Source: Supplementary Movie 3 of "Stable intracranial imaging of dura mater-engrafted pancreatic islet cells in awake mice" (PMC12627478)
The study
The authors place isolated pancreatic islets on the dura mater (outermost brain covering) of mice, under a glass cranial window, and image the grafts by confocal microscopy in head-fixed awake mice or under anaesthesia.

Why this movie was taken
It belongs to a set of blood flow recordings made about 6 weeks after transplantation, in the awake state and then under isoflurane; this one is under isoflurane. Islets came from non-transgenic mice; recipients were female C57BL/6J. Green: FITC-dextran (2000 kDa), injected intravenously to fill vessels. Red: injected red blood cells labelled with the far-red dye DiD. The islet boundary is not marked. Single confocal plane, one panel, acquired at 55.5 frames per second (18 ms per frame) and displayed at 10 per second, so playback is slowed. A title card comes first. The printed number is the frame number, not time. Scale bar 20 µm.

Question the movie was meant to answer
How do labelled red blood cells move through the capillaries of the grafted islet under isoflurane anaesthesia?

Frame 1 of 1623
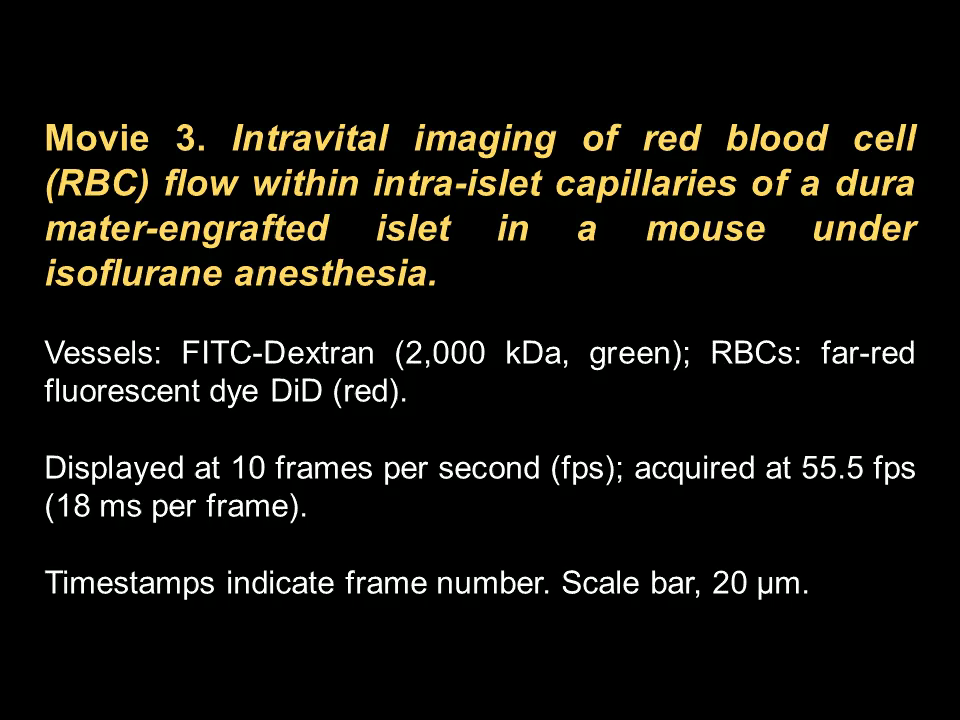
A pancreatic islet is a small cluster of endocrine cells, mainly insulin-secreting beta cells with alpha and delta cells, threaded by a dense capillary network. In native islets the endothelium is thin and fenestrated, maintained largely by VEGF-A from the endocrine cells, so glucose reaches them and hormones leave quickly. Isolation cuts that supply. A graft must rebuild it from host vessels, here those of the dura, probably joined by surviving donor endothelium. In other transplant sites this takes roughly two weeks, so at about six weeks the network should be mature.

The 2000 kDa FITC-dextran is large enough to stay mostly in plasma and outline perfused lumens. DiD marks only the injected red cells, which act as tracers among unlabelled ones, and their passage reports speed, direction and route at branches. At 18 ms per frame, a cell moving 1 mm/s would travel 18 µm between frames. Isoflurane dilates vessels, lowers arterial pressure and can blunt insulin secretion, so it could push capillary flow either way; the awake recordings provide the comparison.

This frame is only the title card. No vessel or red cell is visible yet, so the graft's perfusion cannot be judged.

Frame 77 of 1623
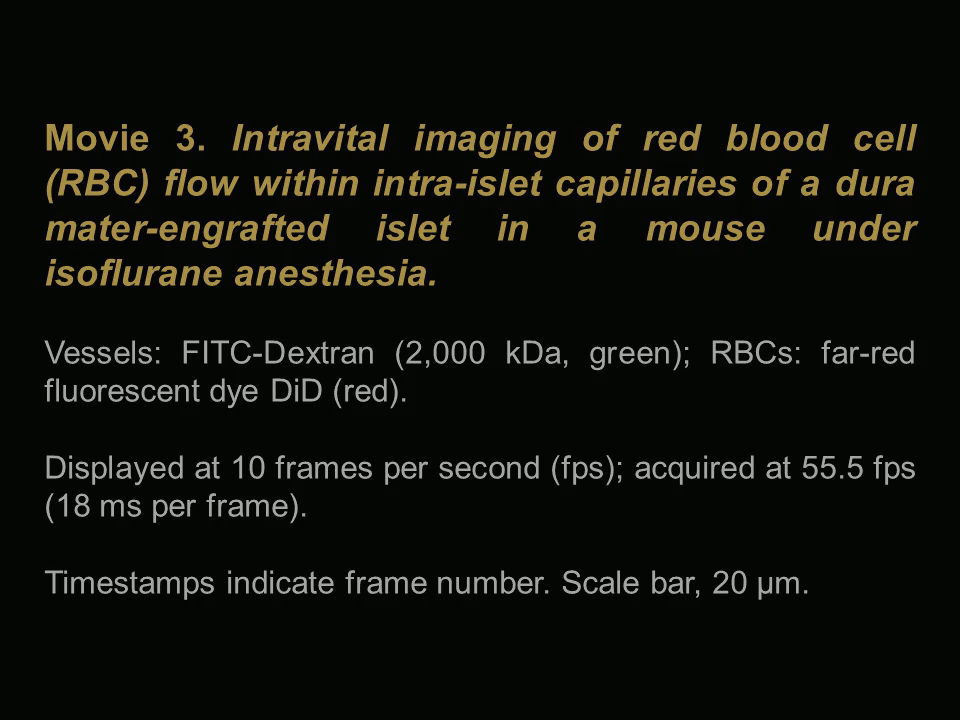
The graft's circulation is still out of view: the title card is only starting to fade into the recording, with no capillary or DiD-labelled red cell resolvable yet. The dimming is an editing transition, so it says nothing about FITC-dextran filling, perfusion or the effect of isoflurane.

When the vessels appear, dextran alone will show which lumens are connected to the circulation, but not how fast they flow, because plasma dye can also remain in a stalled segment. Passing DiD-labelled cells will be the evidence for flow. A segment without them could be stalled, carrying only plasma, or simply not yet visited by one of the labelled cells, so repeated passages will be needed to tell these apart.

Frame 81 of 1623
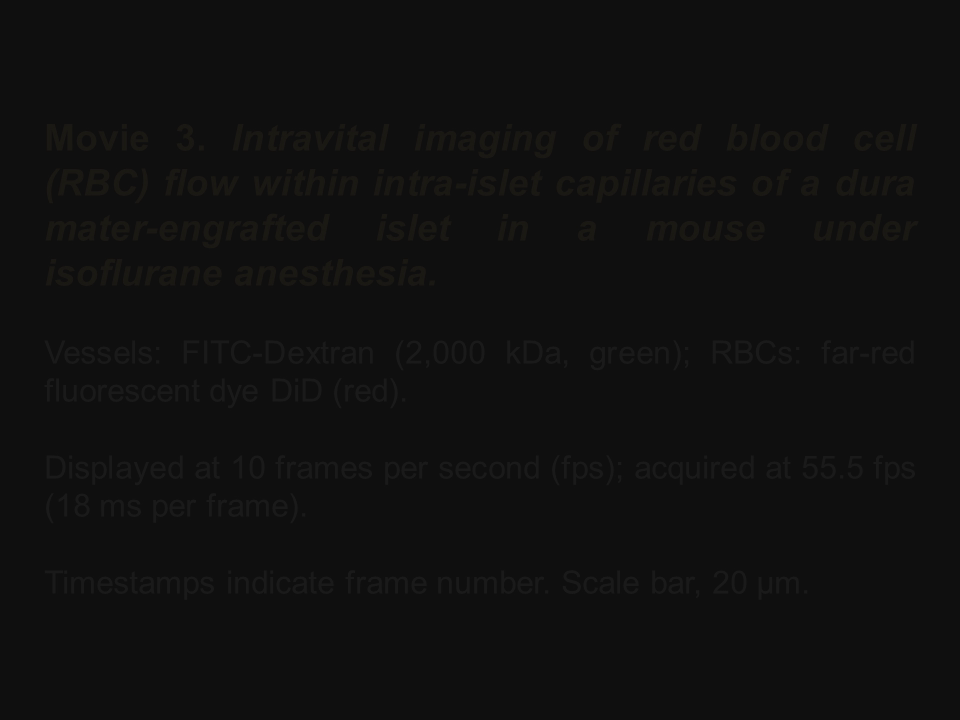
The grafted islet has still not come into view: the title card has almost faded out, and no FITC-dextran-filled lumen or DiD-labelled red cell shows beneath it, even when the frame is brightened. The darkness comes from the edit, so it does not mean that capillaries are empty or that isoflurane has stopped flow.

Once the recording starts, the pattern of passage will matter as much as speed. Red cells in capillaries about as wide as themselves must deform and travel in single file, so they usually share the lumen with short stretches of plasma, and their speed can vary from moment to moment as cells divide unequally at branches. One fast or slow cell will therefore say little about the anaesthetised state; several cells following the same segment will say more.

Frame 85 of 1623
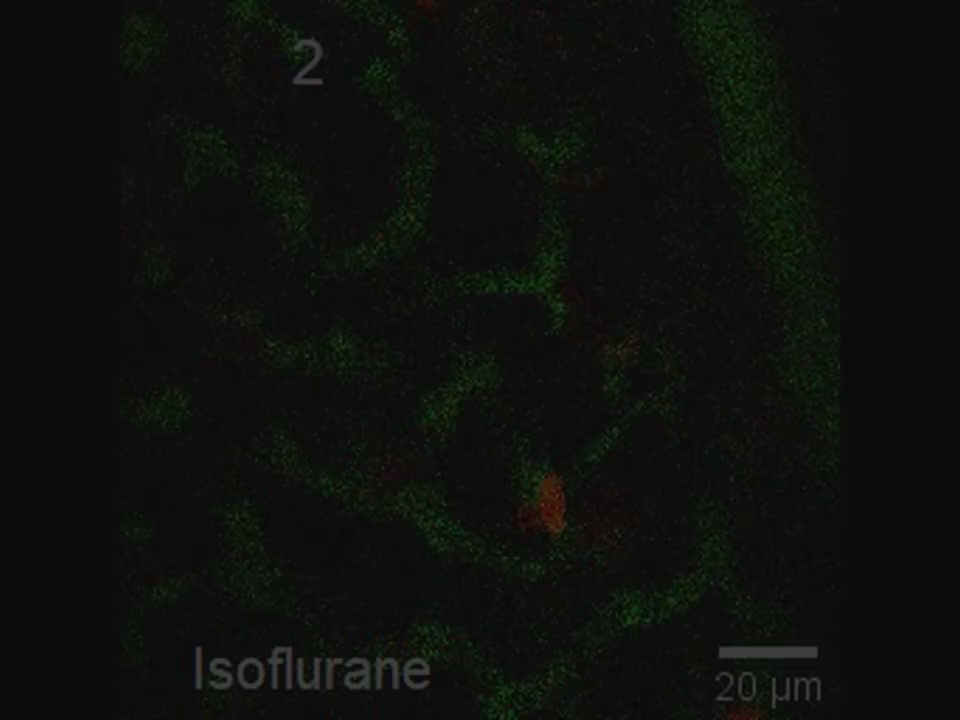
The graft now shows a perfused microcirculation: FITC-dextran fills a branching, winding set of capillaries roughly 3.5–8 µm wide, so these lumens have received plasma from the host. Many segments end abruptly, most likely because they leave the single confocal plane rather than being blind. The dark spaces between them are probably occupied by endocrine cells, each close to a capillary. A wider vessel, about 13 µm, runs along one side. In the companion version of this recording with backscatter, it lies in brighter, smoother tissue beyond the capillary-rich zone, so it is probably a dural vessel beside the graft. Whether it feeds or drains the network cannot be told without flow direction.

One strong DiD signal, about 5 by 12 µm, sits beside a dextran-filled segment. It could be a red cell stretched in a narrow lumen, two cells in line, or one cell smeared by movement during the scan. Fainter DiD-channel patches may be out-of-focus cells or tissue autofluorescence. Flow cannot yet be judged.

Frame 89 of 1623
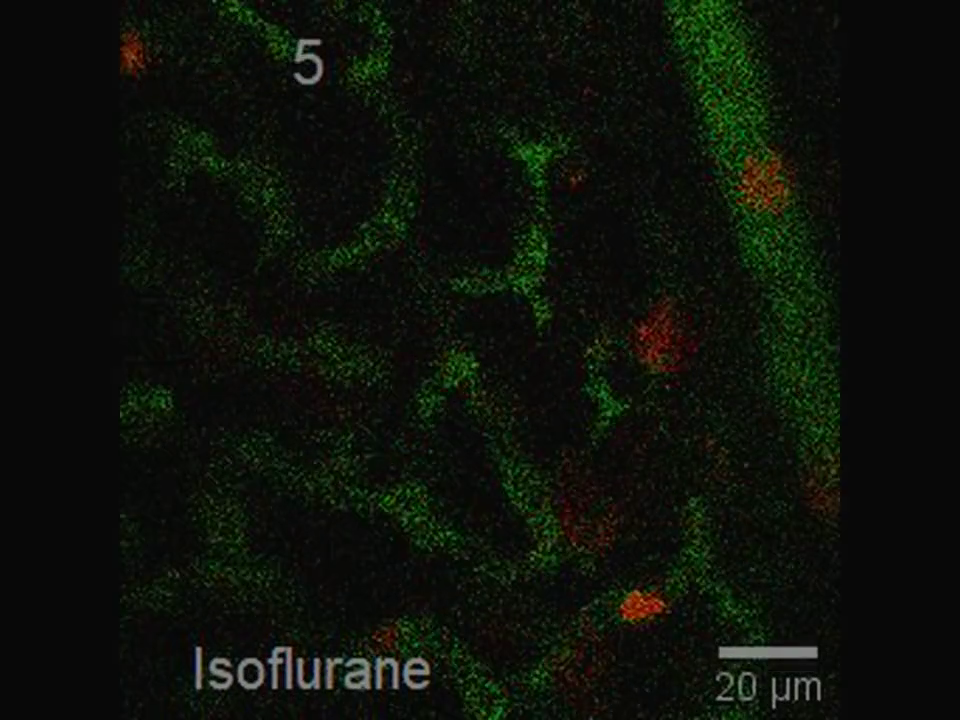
Red cells are moving through the graft under isoflurane, so at least some of these capillaries carry flow and are not merely filled with trapped plasma. The printed counter moves from 2 to 5, about 54 ms. In that time, the strongly DiD-labelled cell has left its earlier position, and FITC-dextran fills the adjoining segment, as expected when plasma follows a cell through a narrow lumen. A similar compact signal now lies about 28 µm away beside a branch. If it is the same cell, it averaged roughly 0.5 mm/s, but the route is not continuous in this plane. A soft DiD patch lay next to the first cell in both views, so the compact signal could equally be that deeper cell coming into focus while the first one dived.

A labelled cell has also entered view in the wide vessel, with plasma beside it, so it need not travel in single file; its direction is still unknown. Broad, faint DiD patches outside bright lumens are probably cells above or below focus, and the newly appearing one beside the wide vessel argues against fixed autofluorescence.

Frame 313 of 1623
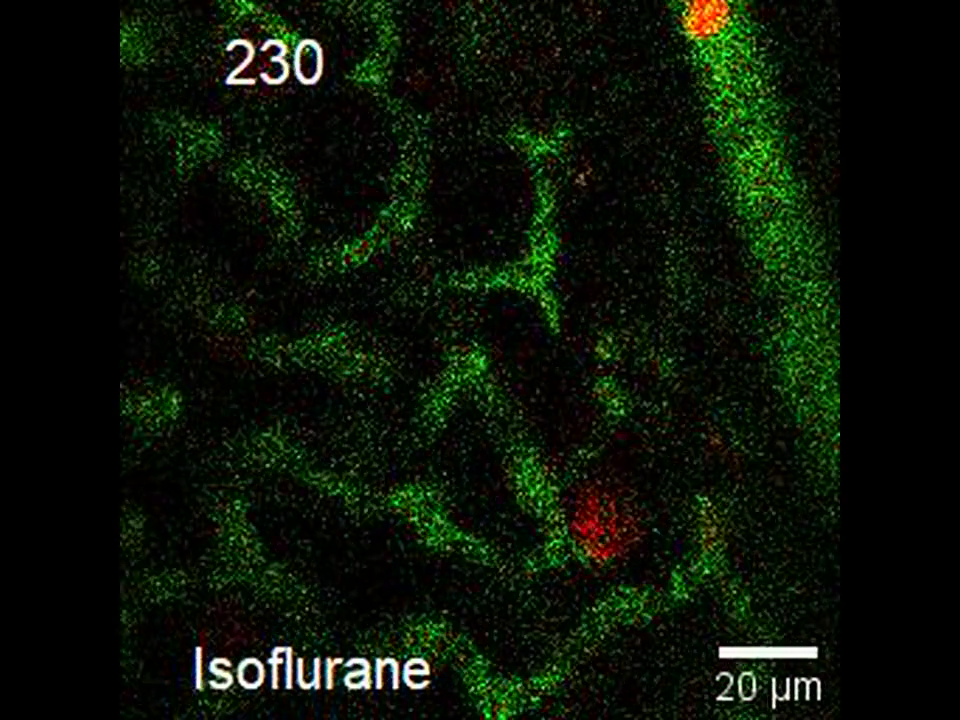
The graft's capillaries keep carrying red cells over these roughly 4 s, while their FITC-dextran-filled lumens hold the same layout and width, so flow runs through a stable network. In-focus cells usually clear a given spot within about 50–110 ms, which argues against prolonged stalling. The tissue jerks sideways by about 2–4 µm every 0.7 s and returns, probably with breathing.

About 600 ms before this view, one labelled cell could be followed for 270 ms: from an upper arm of the Y-shaped capillary down its stem, out along the side arm and into the next segment, at roughly 0.1–0.5 mm/s.

The oblique capillary in the lower middle also gives a direction. Twice, a cell in its lumen is followed 54 ms later by a broad, soft DiD signal just past its lower end. Cells probably travel down it and leave the focal plane, at roughly 0.2–0.5 mm/s in projection.

In the wide vessel, cells at the end nearest the lower fork-shaped capillary are repeatedly followed 54 ms later by cells at its other end, nearly 100 µm away. It probably flows away from the fork, at about 1.8 mm/s. One tiny spot beside the Y-shaped capillary stays put, so it is probably autofluorescence or a lodged cell or fragment.

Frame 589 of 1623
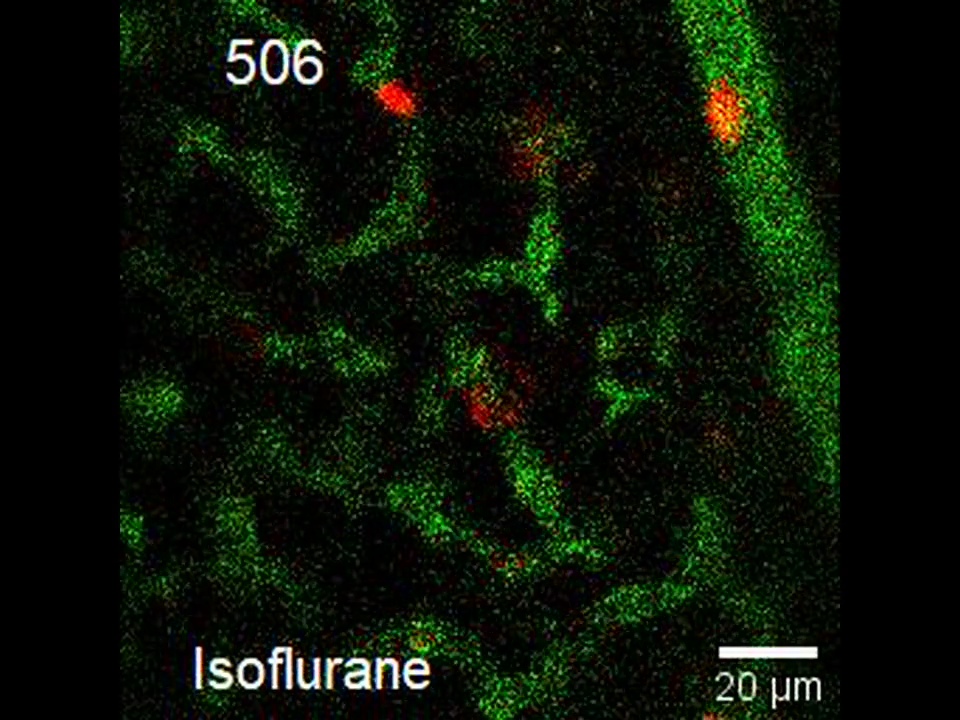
About 5 s later, the graft still distributes red cells through the same network, with no lasting change in capillary width or layout, so nothing here suggests a drift in flow under isoflurane. DiD-labelled cells now appear in branches that were only plasma-filled in the previous view. One blocks nearly the whole lumen of the arched capillary, displacing FITC-dextran, as expected of a deformable cell in a tight fit. About 800 ms earlier, signal at the arch's lower end was followed 54 ms later by cells farther along it, so the arch probably flows away from that end. Within the last half second, cells also occupied each upper arm of the Y-shaped capillary in turn, so both arms are perfused.

The bend above the oblique capillary receives cells repeatedly, once with one in each leg, while intervening moments show plasma alone. Irregular spacing of tracers among unlabelled cells probably explains this better than stop-and-start flow. A faint signal near the oblique segment's lower end 54 ms later fits the proposed downward travel, without proving it. Wide-vessel sightings again fit fast flow away from the fork. The tiny fixed spot persists.

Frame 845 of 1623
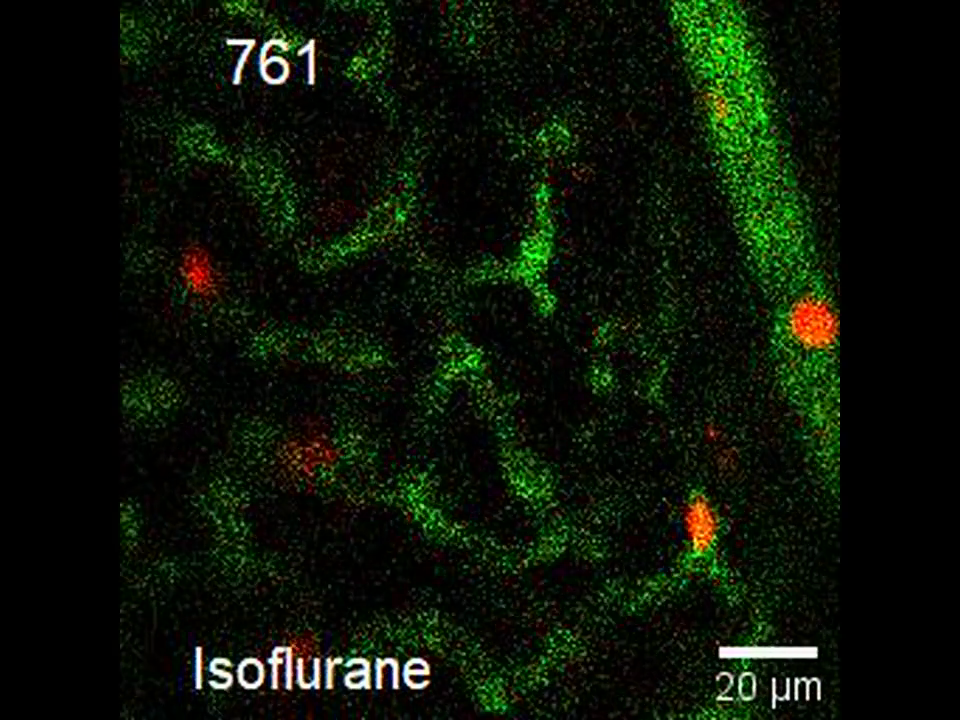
Flow through the graft stays steady over another 4.6 s of isoflurane: the FITC-dextran lumens keep their layout and approximate width, and most in-focus DiD-labelled cells still clear a given spot within about 50–110 ms. A cell now sits lengthwise in the stem of the fork next to the wide vessel, about 6 by 11 µm. It probably came down the oblique capillary: 108 ms ago a cell was near that segment's lower end, and 54 ms later a soft signal lay between the two. The pair of steps, about 11 and 24 µm, gives roughly 0.2–0.45 mm/s and suggests that an out-of-focus link joins the oblique capillary to the fork.

The wide vessel runs faster than the capillaries. Cells near its fork end are followed 54 ms later by cells almost 100 µm away at the other end, about 1.8 mm/s.

Parts of the small capillary loop beside the wide vessel lose and regain dextran. The gaps pass from the loop's upper part to the limb nearest the wide vessel in about 54 ms, in the same order as labelled cells, so unlabelled red cells displacing plasma probably cause them there.

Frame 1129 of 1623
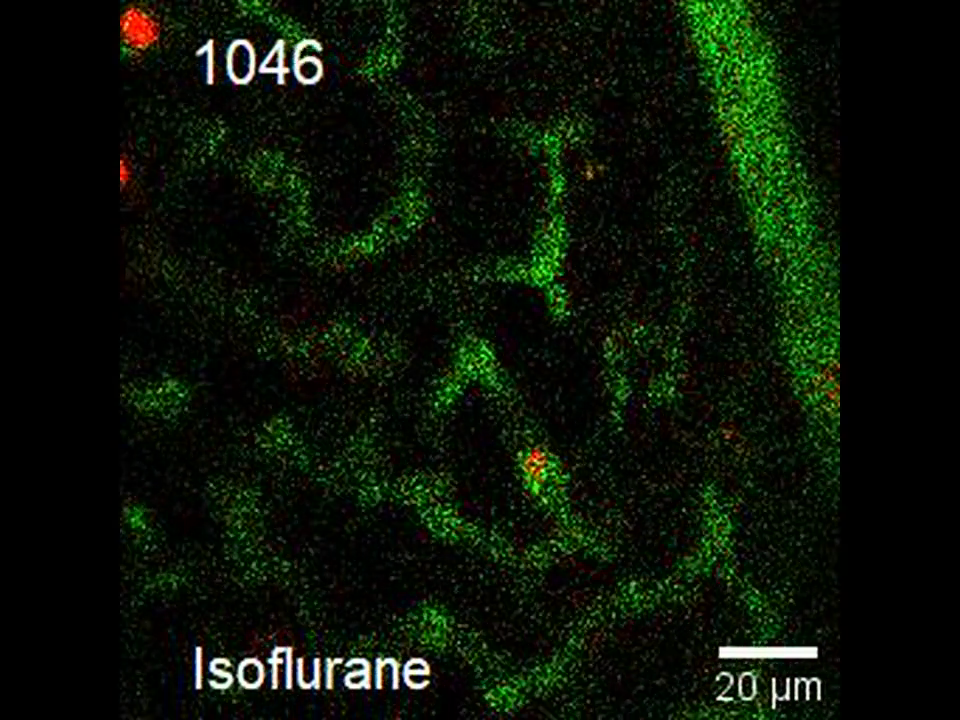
The graft maintained its perfusion over another 5 s of isoflurane: the FITC-dextran lumens keep their layout and approximate width, and the fork stem next to the wide vessel holds plasma again, so its cell did not lodge there.

The small loop now shows its route. About 2 s before this view, a soft DiD signal beside the wide vessel sharpened as it entered a faint capillary, then passed down the loop's nearest limb and out along its stalk toward the oblique capillary. It stayed in view for about 380 ms, at roughly 0.1–0.3 mm/s, fastest in the narrow loop. The wide vessel probably gives off this feeding branch outside the focal plane, though an unseen vessel above or below it could supply the cell.

The bend above the oblique capillary probably acts as a dividing branch fed from outside the focal plane. About 650 ms before this view, a DiD-labelled cell sat in each leg; 54 ms later both had cleared and soft signals lay below each leg, roughly 24 µm away. If these are the same cells, both legs carry flow away from the bend at about 0.45 mm/s, though the pairing is not certain. The oblique leg has received cells repeatedly since, including one now.

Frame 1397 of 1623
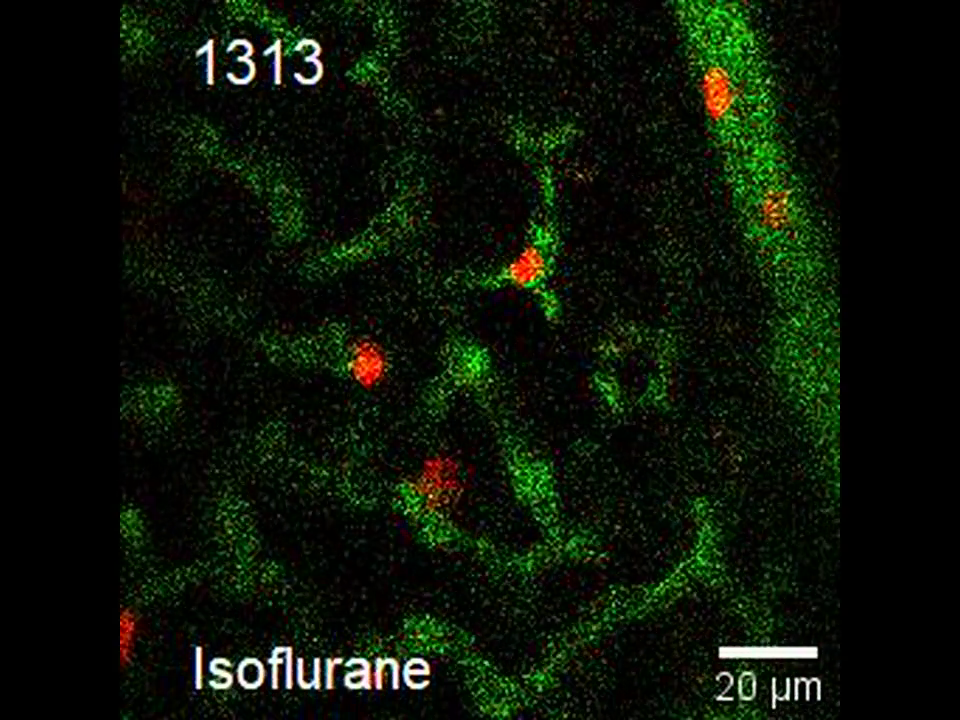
The graft stays perfused over another 4.8 s of isoflurane, with its FITC-dextran-filled lumens unchanged in layout and approximate width. The Y-shaped capillary again carries a cell downward: a DiD-labelled cell in its stem is followed 54 ms later by one at the lower junction, about 12 µm on, or about 0.2 mm/s.

About 600 ms earlier, a soft signal near the arch's lower end was followed 54 ms later by a cell between the Y's side arm and the bend, about 23 µm on. The bend may therefore be fed through a partly out-of-focus vessel from that side, not by the Y, whose side arm earlier sent its cell on to another segment. Later, one cell at the bend's top was followed 54 ms afterward by a cell in its left leg and another in the oblique leg, strengthening the case for a dividing branch.

Not every cell clears within 110 ms. At the left leg's lower end, signal held its place for at least 216 ms, dimming before a soft patch appeared about 10 µm farther down. A cell probably slowed or dived out of focus, although successive cells could look the same. The wide vessel still fits flow away from the fork, though less clearly than before.

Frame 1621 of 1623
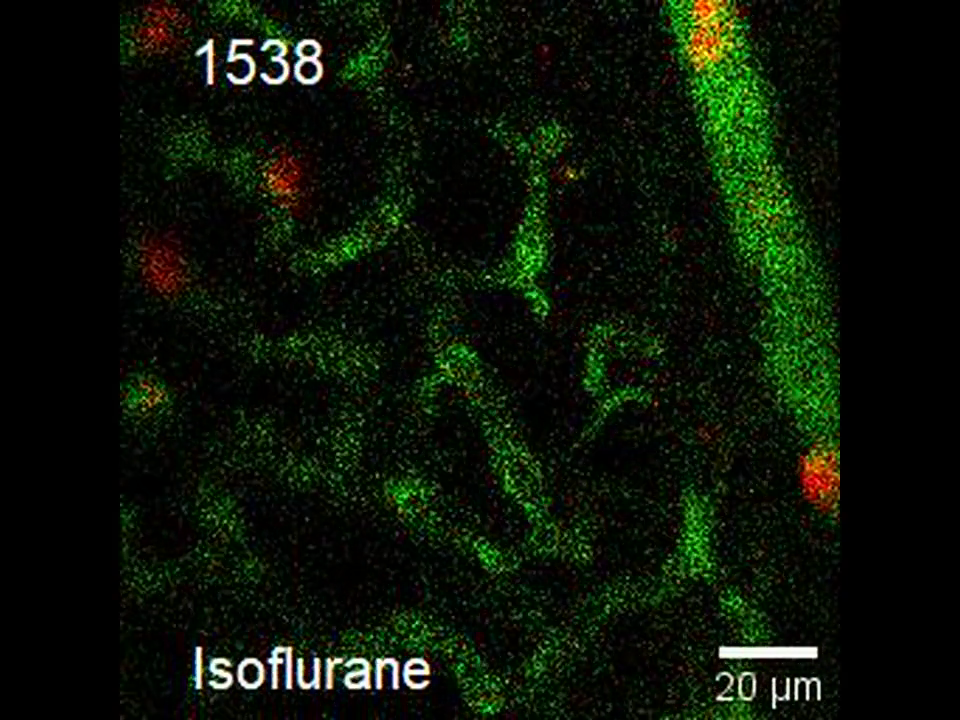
The graft ends the recording still perfused, about 28 s after it began, and its lower V-shaped capillary now reveals a likely direction. About 380 ms before this view, two DiD-labelled cells lay close together in its left arm. Within 54 ms, an elongated signal, perhaps the pair in line, occupied the base of the V, and after another 54 ms a cell stood at the start of the right arm. Red cells therefore probably run toward the fork beside the wide vessel, at roughly 0.2–0.5 mm/s.

A soft signal at the top of the oblique leg was followed by one about 17 µm farther down, again supporting descent from the bend.

The wide vessel carried at least four labelled cells 54 ms ago, and only two remain. The cell then nearest the fork probably accounts for the one now at the far end, about 97 µm away, which fits flow away from the fork at about 1.8 mm/s. Twice in this interval, a soft signal at its edge sharpened as it entered the small loop's feeding capillary, so the wide vessel probably supplies that loop. Isoflurane did not produce lasting stasis here; whether it slowed flow requires the awake comparison.

